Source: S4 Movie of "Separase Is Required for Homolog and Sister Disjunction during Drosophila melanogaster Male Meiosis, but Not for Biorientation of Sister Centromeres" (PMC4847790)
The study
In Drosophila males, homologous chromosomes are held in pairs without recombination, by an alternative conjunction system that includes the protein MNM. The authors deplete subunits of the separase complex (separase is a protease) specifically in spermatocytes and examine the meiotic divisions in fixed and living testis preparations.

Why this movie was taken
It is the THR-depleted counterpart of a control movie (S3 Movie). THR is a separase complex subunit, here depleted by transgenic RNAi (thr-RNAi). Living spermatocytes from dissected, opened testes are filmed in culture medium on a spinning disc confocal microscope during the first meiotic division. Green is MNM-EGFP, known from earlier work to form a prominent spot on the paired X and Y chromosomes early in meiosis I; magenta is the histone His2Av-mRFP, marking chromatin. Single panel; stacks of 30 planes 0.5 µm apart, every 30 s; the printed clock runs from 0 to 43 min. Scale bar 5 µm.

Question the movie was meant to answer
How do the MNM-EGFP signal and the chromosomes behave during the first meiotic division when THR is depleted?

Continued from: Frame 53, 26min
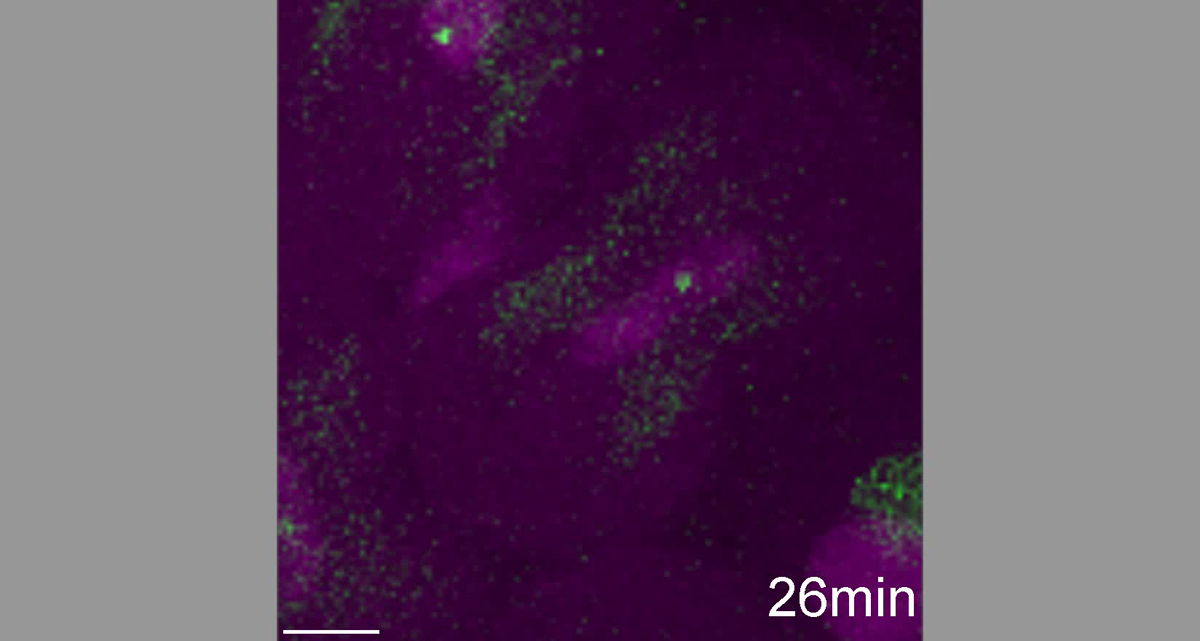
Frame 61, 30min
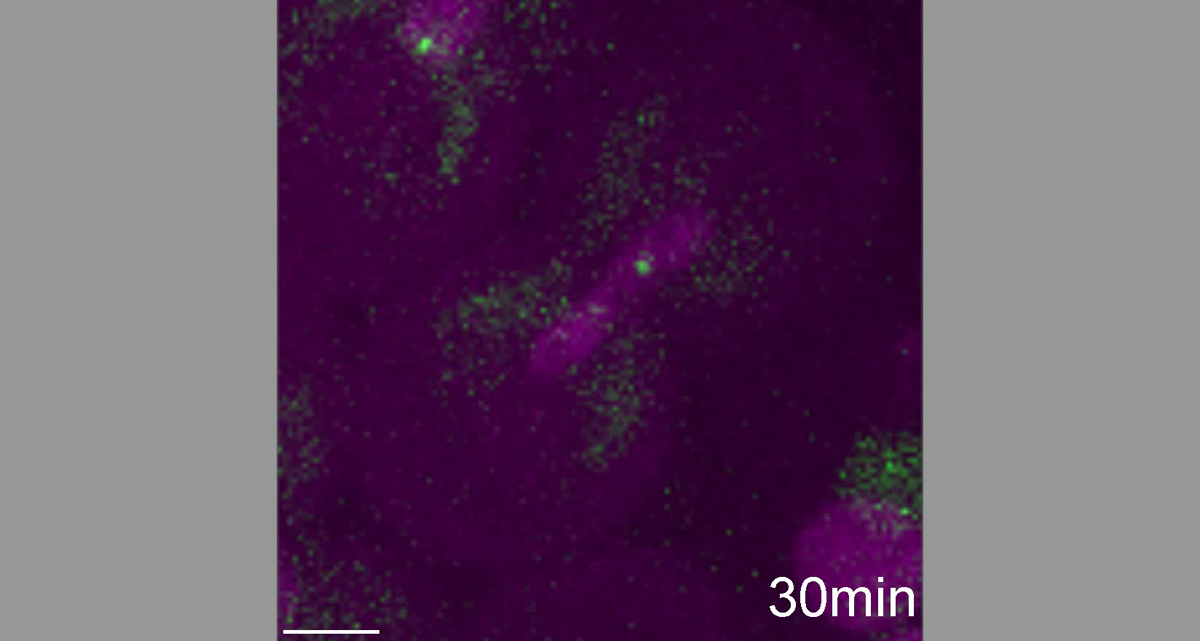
The central spermatocyte is probably beginning cytokinesis with its homologs still joined. The flanking cytoplasmic speckle, which had only gaps at 26 min, now bends inward on both sides of the spindle, forming two arms on each side that converge toward the chromatin's midpoint. Faint rounded outlines on either side suggest two daughter lobes, so a furrow is probably ingressing, although no membrane marker confirms it. The chromatin lengthens slightly, to about 12 µm, and thins near its middle, but no break opens.

MNM remains one compact spot, flickering without steady loss, but it lies about 2 µm to one side of this waist. The chromatin crossing the cleavage plane could be held by sex-chromosome arms that are still conjoined at the MNM site, by linked autosomes or by tangles; the spot alone does not say which. Division machinery apparently does not wait for homologs to part.

The upper cell also keeps its MNM spot, but only the near end of its chromatin is still in view. The lower cell slips largely out of view, so its outcome cannot be followed.

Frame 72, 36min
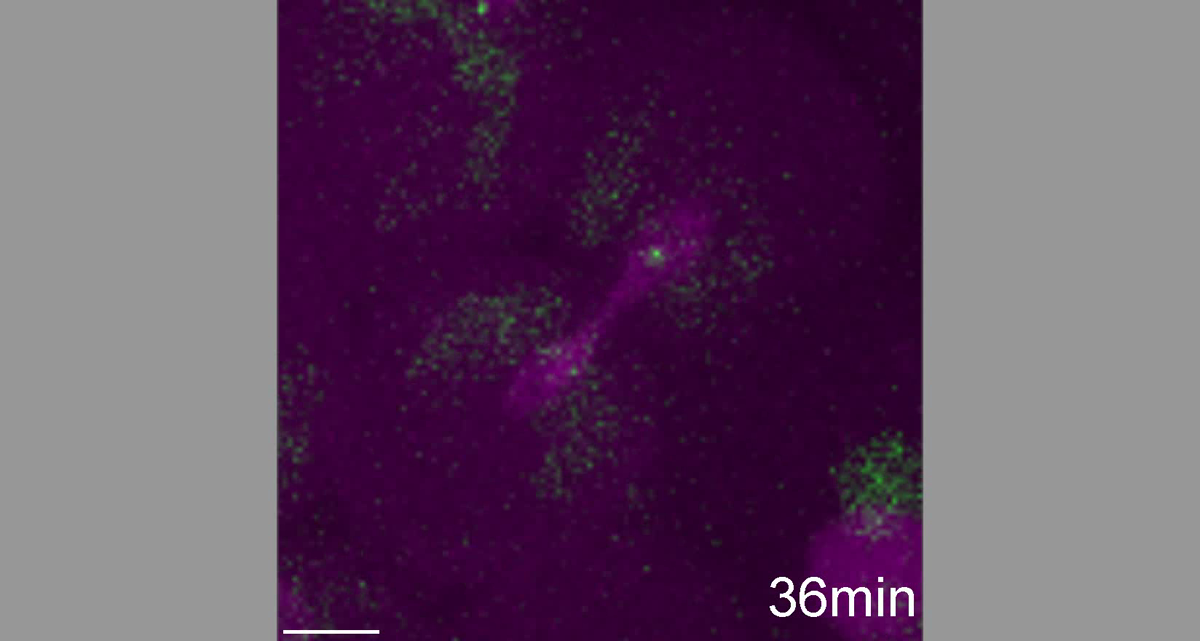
The central spermatocyte is probably pulling its unseparated chromatin into a bridge through the cleavage plane as cytokinesis advances. From about 32 min the His2Av bar thins near its middle, becoming by 36 min two masses joined by a strand no more than about 1 µm wide, while its length grows from about 12 to 15 µm. Poleward force could stretch still-linked chromatin this way, and a furrow may be squeezing it too. The speckle arms draw apart into two groups, one beside each mass, as if each daughter half were taking its share of cytoplasm.

MNM persists as one flickering spot and moves off with one mass, from about 2 to about 4 µm from the thinnest point. The MNM-marked X–Y site therefore does not span the waist. X and Y may be going to one pole still conjoined, with linked autosomes forming the bridge, though sex-chromosome arms could also contribute. The upper cell mostly leaves view.

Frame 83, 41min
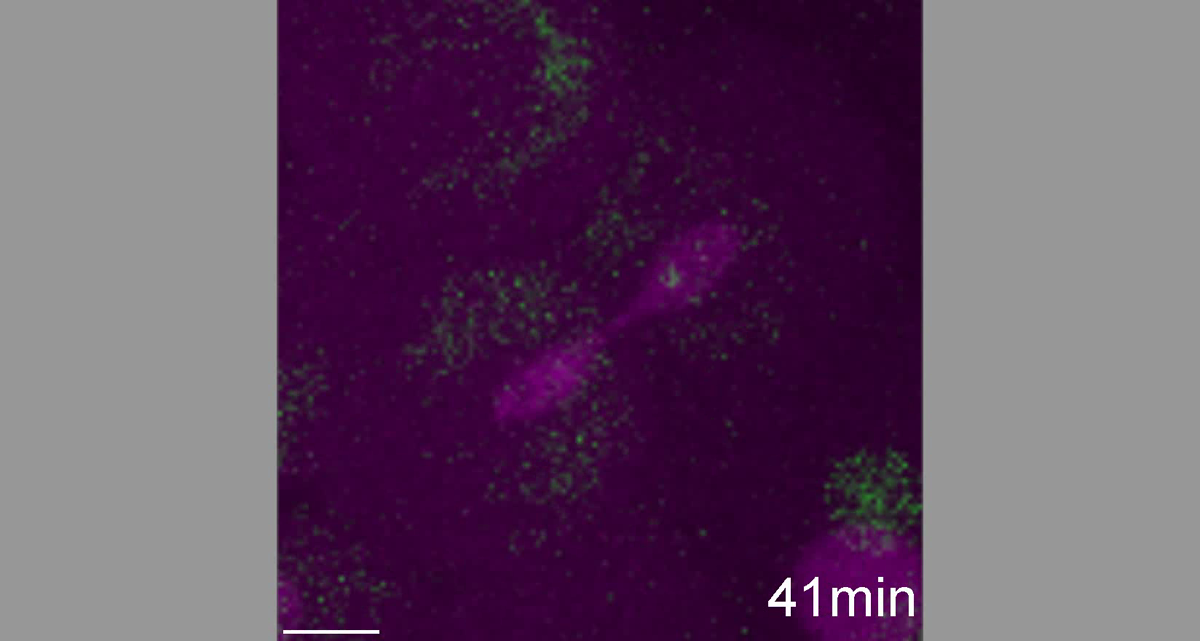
The central spermatocyte is probably in telophase, its two chromatin masses rounding toward daughter nuclei while still tied by the bridge. Elongation has nearly stalled, from about 15 to 16 µm in 5 min, so poleward movement seems largely spent without severing the link. Both masses become plumper, smoother-edged teardrops that taper into a short, thin strand, as expected if chromatin is decondensing while the strand stays under tension. Cytoplasmic speckle still sits in separate groups beside each mass, although no membrane marker shows whether a furrow has closed on the bridge.

MNM remains in only one mass, still about 4 µm from the thinnest point, facing the bridge. It flickers and ends fainter and less compact, so slow loss, bleaching or focus are all possible, but abrupt removal is not seen. MNM's persistence this late fits a need for THR to clear it. The bridge itself lacks a visible MNM spot, so what links the masses remains unresolved: autosomal conjunction, uncut cohesin or tangled DNA could contribute.

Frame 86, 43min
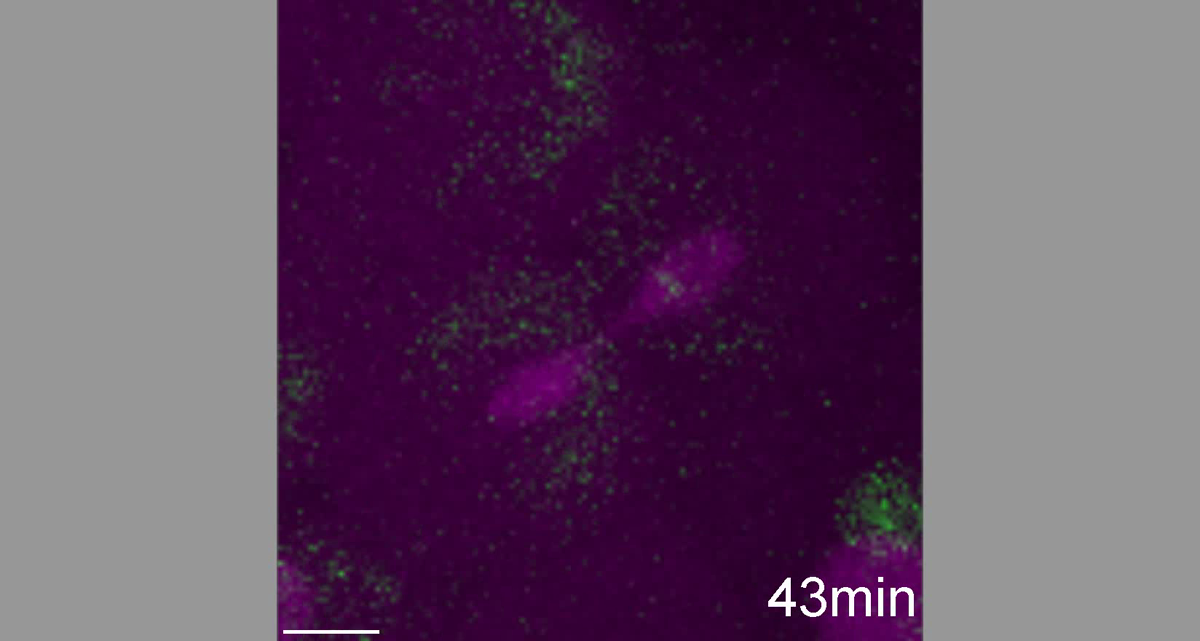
The central spermatocyte ends the movie in probable telophase with its homologs incompletely separated. Its two His2Av masses stay near 16 µm end to end, so poleward travel has essentially stopped. The bridge is very faint and flickers, but some His2Av signal remains along it, above the level on either side, so it cannot be called severed.

MNM remains about 4 µm from the bridge's thinnest point in the same mass, weak and loosely grouped by 43 min. Gradual loss or bleaching remains possible, but MNM has outlasted anaphase movement and apparent daughter formation. In the matching control cell, MNM falls to near background within about 1.5 min as the homologs part, and two unbridged chromatin sets span about 20 µm within 8 min. The contrast fits separase being needed to remove MNM and release homologs, while spindle elongation and division proceed without it. It rests on one cell of each kind, and the bridge's linkage is still unidentified.

The speckle stays partitioned beside both masses. A similar haze flanks the spindle in a THR-depleted cell carrying an EGFP-tagged centromere protein instead of MNM, so it is probably background rather than MNM. Mitochondria, which follow spindle microtubules into both daughters in fly spermatocytes (PMC12562674), are a likely source.

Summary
In Drosophila males, conjunction proteins including MNM hold homologs together without recombination. Spindle fibres pull the partners toward opposite poles, and anaphase I requires the linkage to be released. In these THR-depleted spermatocytes, each of three cells starts with one compact MNM spot, in the central cell on its smallest bivalent, probably X–Y. The central cell gathers its bivalents by about 4 min and rearranges them until about 12 min without parting them. Its chromatin loosens from about 8 min and loses sharp, condensed structure fastest at 12–14 min, while still one group. From about 19 min the mass elongates, probably under spindle force, to about 9.5 µm at 24 min and 12 µm at 30 min, as cytoplasmic speckle bends inward as if a furrow were forming. By 36 min two masses remain joined by a thin bridge. They round up and stall near 16 µm by 41–43 min, with a single MNM spot in one mass, dimmer but still present. Division thus apparently proceeds without clean homolog separation.

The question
With THR depleted, MNM-EGFP is not abruptly removed. The spot persists on unseparated chromatin at 20 min, through elongation at 24–30 min, and beside the bridge at 36–41 min. It dims in steps, to somewhat under half its starting signal by about 24 min, and is weak and loosely grouped at 43 min. In the control cell, MNM falls to near background within about 1.5 min as the homologs part, and the chromatin sets span about 17 µm only 5 min after the drop starts, with no bridge. Here the chromosomes stretch as one mass, at about 0.5 µm per min against roughly 2 in the control, and end as two masses with a bridge (30–43 min) that becomes very faint but is not clearly severed. The movie answers the question clearly for the central cell; the other two leave view before an outcome. The contrast with the control supports a THR effect, from one cell of each kind. Other work proposes that separase acts by cutting UNO, another conjunction protein, rather than MNM itself (PMC7529252).

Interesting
1. The central cell's chromatin loses its condensed shape (8–16 min) before it elongates (from 19 min). In the control, His2Av spreads and dims as the homologs part, so cell-cycle exit probably begins here at 12–14 min while homologs stay linked, softening chromatin that the spindle then stretches. Moderately sure; a nucleus at the field edge does not dim, which argues against bleaching, but overlap in depth still confuses this. Film tubulin and a cyclin B reporter together with histone.

2. MNM starts near the middle of the stretching chromatin (about 21 min) and ends about 4 µm from the bridge's thinnest point, within one mass (36–43 min). X and Y may go to one pole together while autosomes form the bridge. This is a guess from one cell; autosomal MNM is far weaker in other work (PMC6538143), so the lack of a spot on the bridge does not exclude autosomal conjunction. FISH for X, Y and autosomes would identify the strand; removing MNM or cohesin in THR-depleted cells would test what links it.

3. The MNM spot weakens partially and slowly, from about 13 min in the central cell and from about 20 min in the upper cell, which also loses condensation later. That order hints at a slow route tied to exit from division, or residual THR, more than at simple bleaching, but focus and display saturation limit this. Compare with MNM in cells carrying non-cleavable UNO under the same illumination, and follow MNM in fixed cells into meiosis II.

